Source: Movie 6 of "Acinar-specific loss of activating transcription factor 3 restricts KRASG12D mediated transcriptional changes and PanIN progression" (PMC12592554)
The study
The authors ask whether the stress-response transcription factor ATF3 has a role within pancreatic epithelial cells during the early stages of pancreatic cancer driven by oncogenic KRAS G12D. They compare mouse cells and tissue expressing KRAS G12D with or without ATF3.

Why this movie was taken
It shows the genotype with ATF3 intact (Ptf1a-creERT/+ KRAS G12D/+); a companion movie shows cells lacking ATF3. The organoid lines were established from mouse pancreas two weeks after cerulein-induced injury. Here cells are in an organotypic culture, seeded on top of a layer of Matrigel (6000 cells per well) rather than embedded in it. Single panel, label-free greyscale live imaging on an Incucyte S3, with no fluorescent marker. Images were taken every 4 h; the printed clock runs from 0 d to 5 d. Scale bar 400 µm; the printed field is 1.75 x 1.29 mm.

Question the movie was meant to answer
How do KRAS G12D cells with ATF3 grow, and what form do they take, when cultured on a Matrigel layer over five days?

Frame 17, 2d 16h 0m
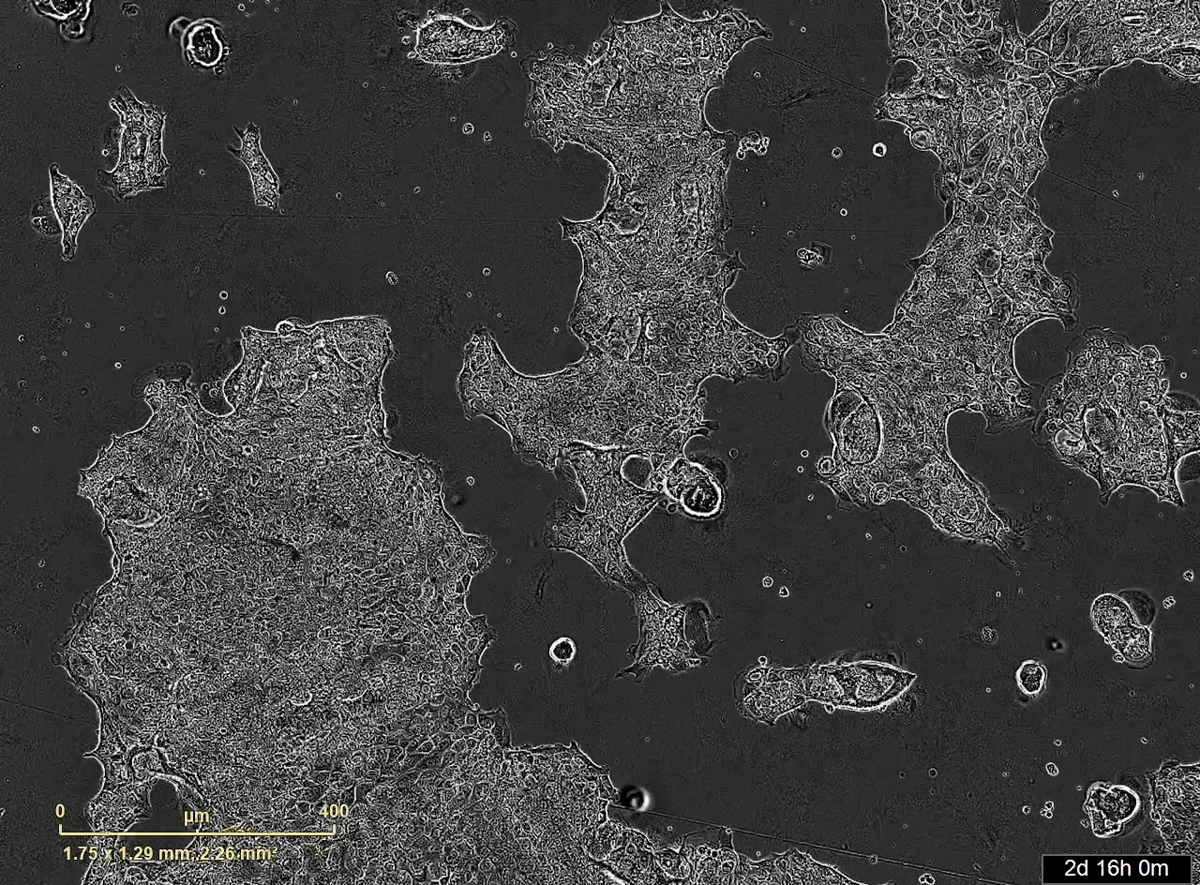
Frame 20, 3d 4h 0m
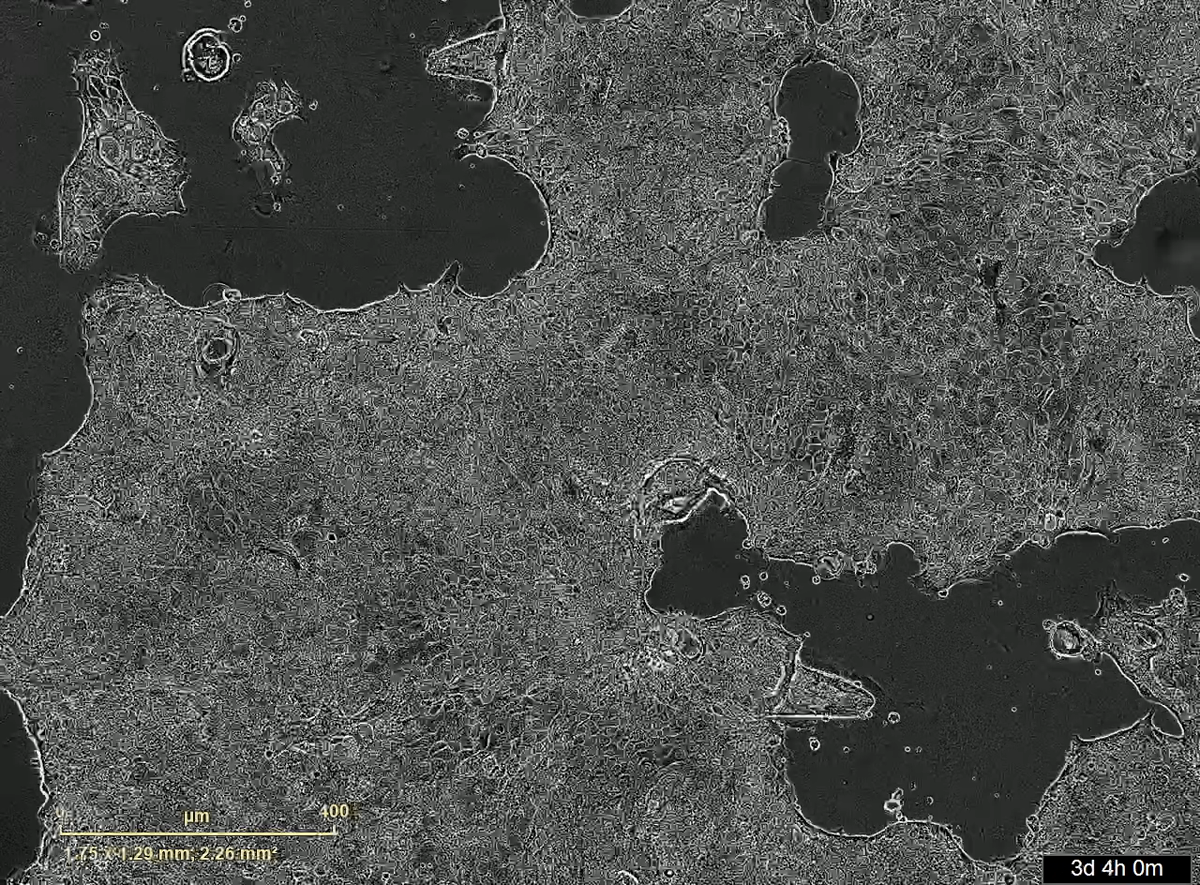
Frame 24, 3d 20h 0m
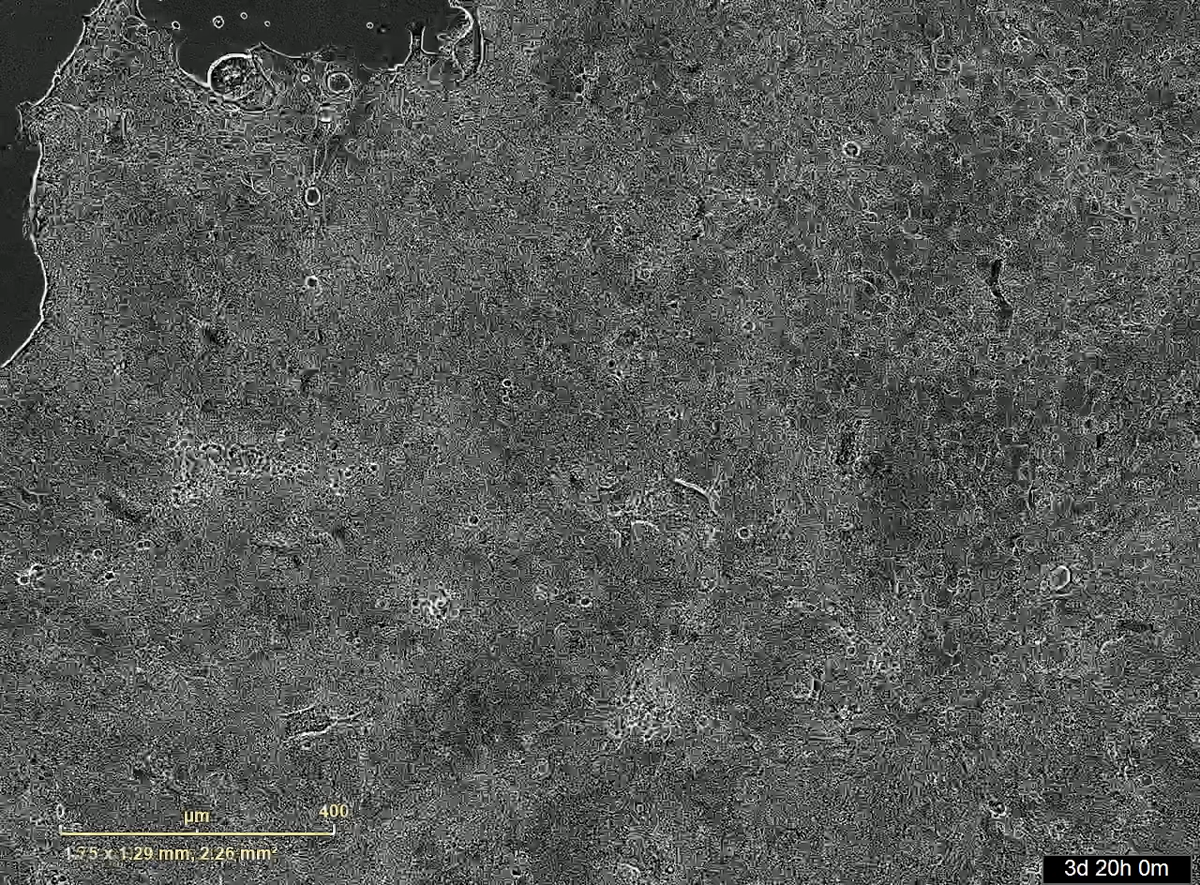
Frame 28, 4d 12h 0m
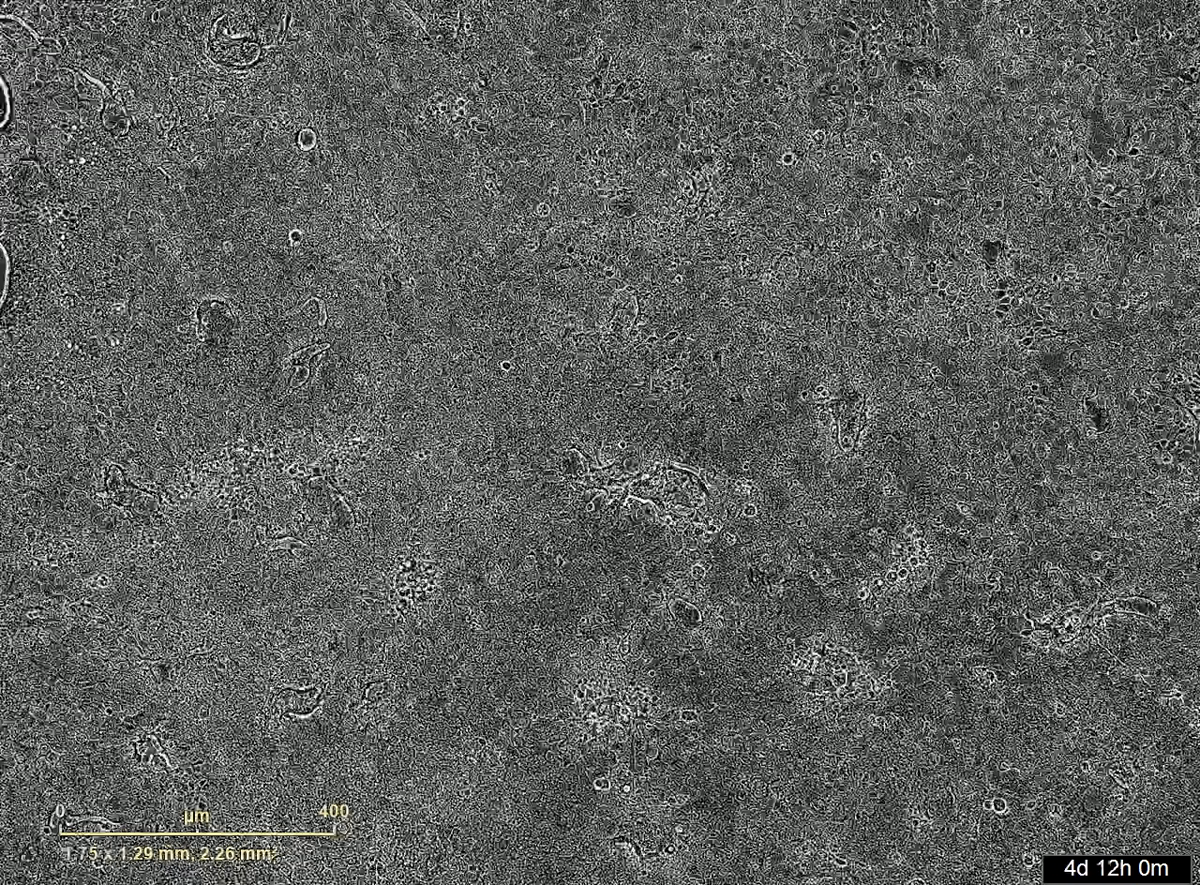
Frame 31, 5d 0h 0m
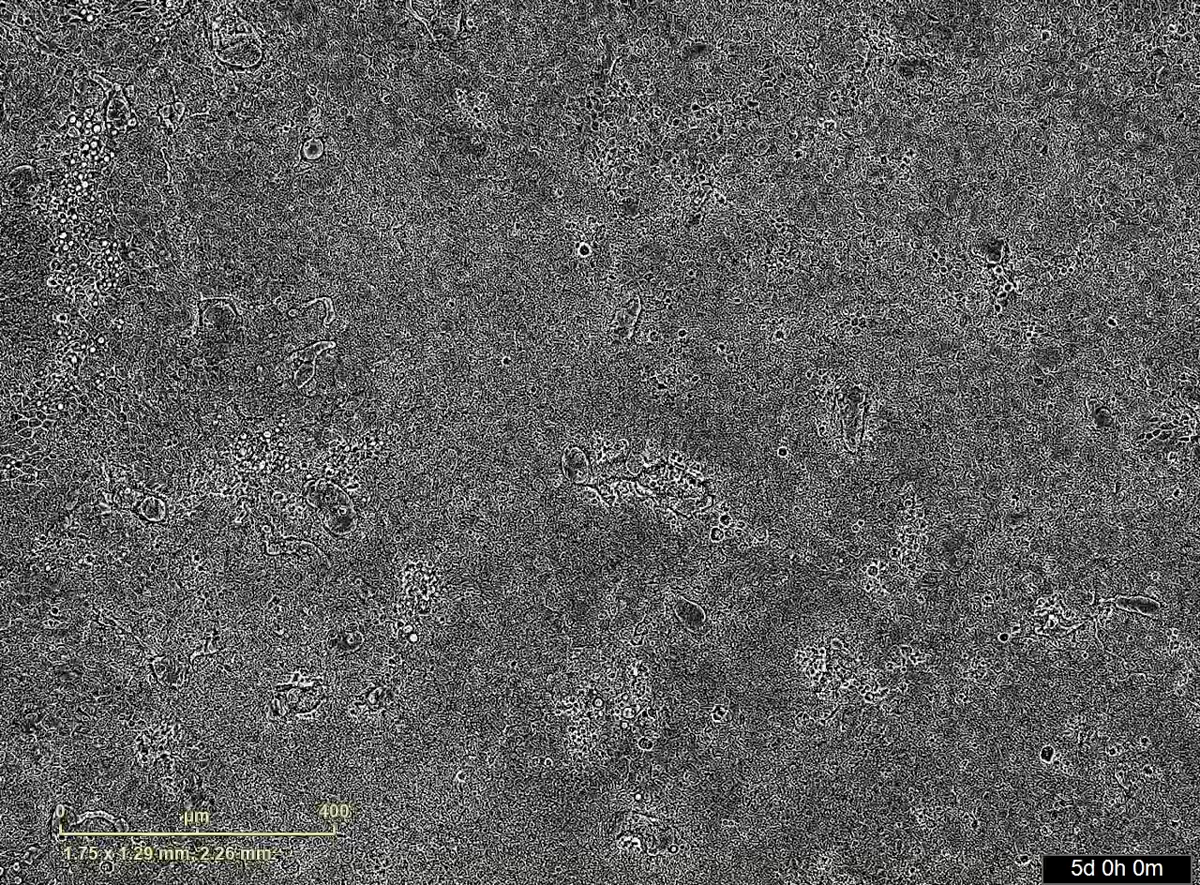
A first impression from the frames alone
Two absorbed clusters appear to leave fixed dark pockets that last to the end. Seen: two compact bodies are taken into the spreading sheet around 2d 12h to 2d 20h and seem to flatten. At nearly the same two positions, small dark marks are visible around 3d 4h to 3d 12h and persist to 5d. The left one becomes an outlined elongated pocket, and the right one a compact dark oval. Both shift only slightly, and together. The notes said the first body had flattened into the sheet, so this qualifies that reading. Inference: absorption may be incomplete, leaving a buried core, pit in the gel, small lumen or trapped dead cells. Sheet form would then retain a positional memory of the earlier clusters and might seed cyst-like foci.

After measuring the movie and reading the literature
Some clump sites stay marked under the sheet
In one movie of early pancreatic cancer cells, two clumps swallowed by a spreading sheet left marks that lasted to day 5, and 5 of 13 other dark patches seen in frame 17 (2 d 16 h) also had a late mark close by.

The first reader saw two compact clumps absorbed by the spreading sheet at about 2.5 days and dark pockets at the same places until day 5. For these two sites the pixels agree. After registration, both marks track back to within 3 px of the absorbed bodies in frame 18, with mean link correlations of 0.67 and 0.64; no random position exceeded 0.55. The track is weaker while the bodies flatten in frames 17-20, and two of the right site's correlations are no better than random. Their common shift is mainly a 20 px step of the whole field. The left pocket is an outlined wedge whose dark part moves, not one fixed spot.

The wider claim, that absorption of clumps leaves pockets, failed the test I could run: of 5 other rounded cores marked in frame 17, none had a late focus within 45 px. Moving clumps may be missed, and five is few.

A different relation did better. Many clumps have a dark, rimmed patch beside them before the sheet comes near. At (690,613) a clump moves off its patch, the sheet covers it, the mark nearly vanishes for about a day, and an outlined oval then appears there; (225,325) shows a similar order. Leaving out the two named sites, 5 of 13 patches lie within 25 px of a late focus, against 0.6 expected for random cell-edge positions. Going the other way, 8 of 14 patches have no such focus, 13 of 20 foci have no marked source, most patch tracks are no stronger than random, and I marked the patches after seeing the late map.

I infer that some clumps dent, digest or coat the Matrigel and that the sheet keeps the imprint. This is untested: there is no depth image, stain or gel marker. Retained or dead cells remain possible, most of all at the named sites, which held both a body and a patch. No cyst is seen forming.

The movie without ATF3 forms no continuous sheet and cannot test persistence. Its clumps seem to lack the patches by eye, but my automatic count is confounded and there is one field per genotype.

The paper reports only loss of 3D form and a confluent monolayer. The nearest paper opened shows MDCK cells deforming Matrigel (PMC4571640); footprints and tunnels are also known. What remains new is small: late marks at earlier clump or patch sites in one movie. Confocal imaging of laminin, actin and cleaved caspase-3 at patches marked before coverage would decide.

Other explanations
1. Incompletely absorbed core, small lumen or trapped dead cells. For: both named sites held a rounded body, and the left frame-18 cup and late wedge have a similar outline. Against: 0 of 5 other cores left a focus within 45 px, though clusters that move while absorbed could be missed (two have a focus at 49 px); pockets also form at (690,613) and (225,325) where the ground was cell-free. Untested: no stain for actin, ezrin, ZO-1 or cleaved caspase-3. About 30%.

2. Folds, domes, multilayer foci or debris arising in the crowded sheet. For: 13 of 20 foci have no marked source within 25 px. Against for the two named sites: back-tracking returns within 3 px with links above every random track. About 15% for these sites, higher for the remaining foci.

3. Optical or compression artefact, or fixed dirt. Against: marks move with the gel during the 20 px step and change shape. About 5%.

4. Seeding of cyst-like foci. No cyst or growing lumen is visible by 5 d; not supported.

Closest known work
Nearest: PMC4571640 (opened). MDCK sheets on soft Matrigel contract and deform it into raised 'tulip hat' forms, with laminin-111 staining showing gel inside. Same: epithelial groups reshape the Matrigel under them. What is left as new: a late mark in a confluent sheet at the site of an earlier cluster or patch, in KRAS G12D pancreatic cells; 2 named sites and 5 of 13 other patches, one movie.

PMC8257581 (opened): MDCK cells leave long-lived fibronectin and laminin footprints that guide later movement. Same: past position stored in the substrate. Differs: single cells on micropatterns, no visible pockets.

PMC3275555 (opened): MDA-MB-231 cells make tunnels in Matrigel in a protease-dependent way and others follow. Same: gel defects made by cells. Differs: invasion under overlaid Matrigel, no covering sheet.

PMC9498339 (not opened, abstract only): cancer spheroids make basement-membrane holes that expand over time. Differs: spheroids embedded in collagen.

No paper found in ten searches or fewer follows absorbed organoids to late pockets.

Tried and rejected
'Absorbed clusters in general leave pockets': rejected as a general claim, 0 of 5 other cores. An automatic bright-rim detector was poor (0 bodies in frame 16, missing obvious ones) and showed no significant enrichment in any frame, so it supports nothing. A dark-pit threshold map picked up background and missed visible patches. A patch-per-cluster count gave 1.2-1.6 (KRAS) vs 0.2-0.8 (APK) in frames 9-15, but is inflated by debris, tracks and blur and depends on cluster number, so the genotype contrast is only a lead. Fixed camera dirt: rejected by the shared 20 px step.

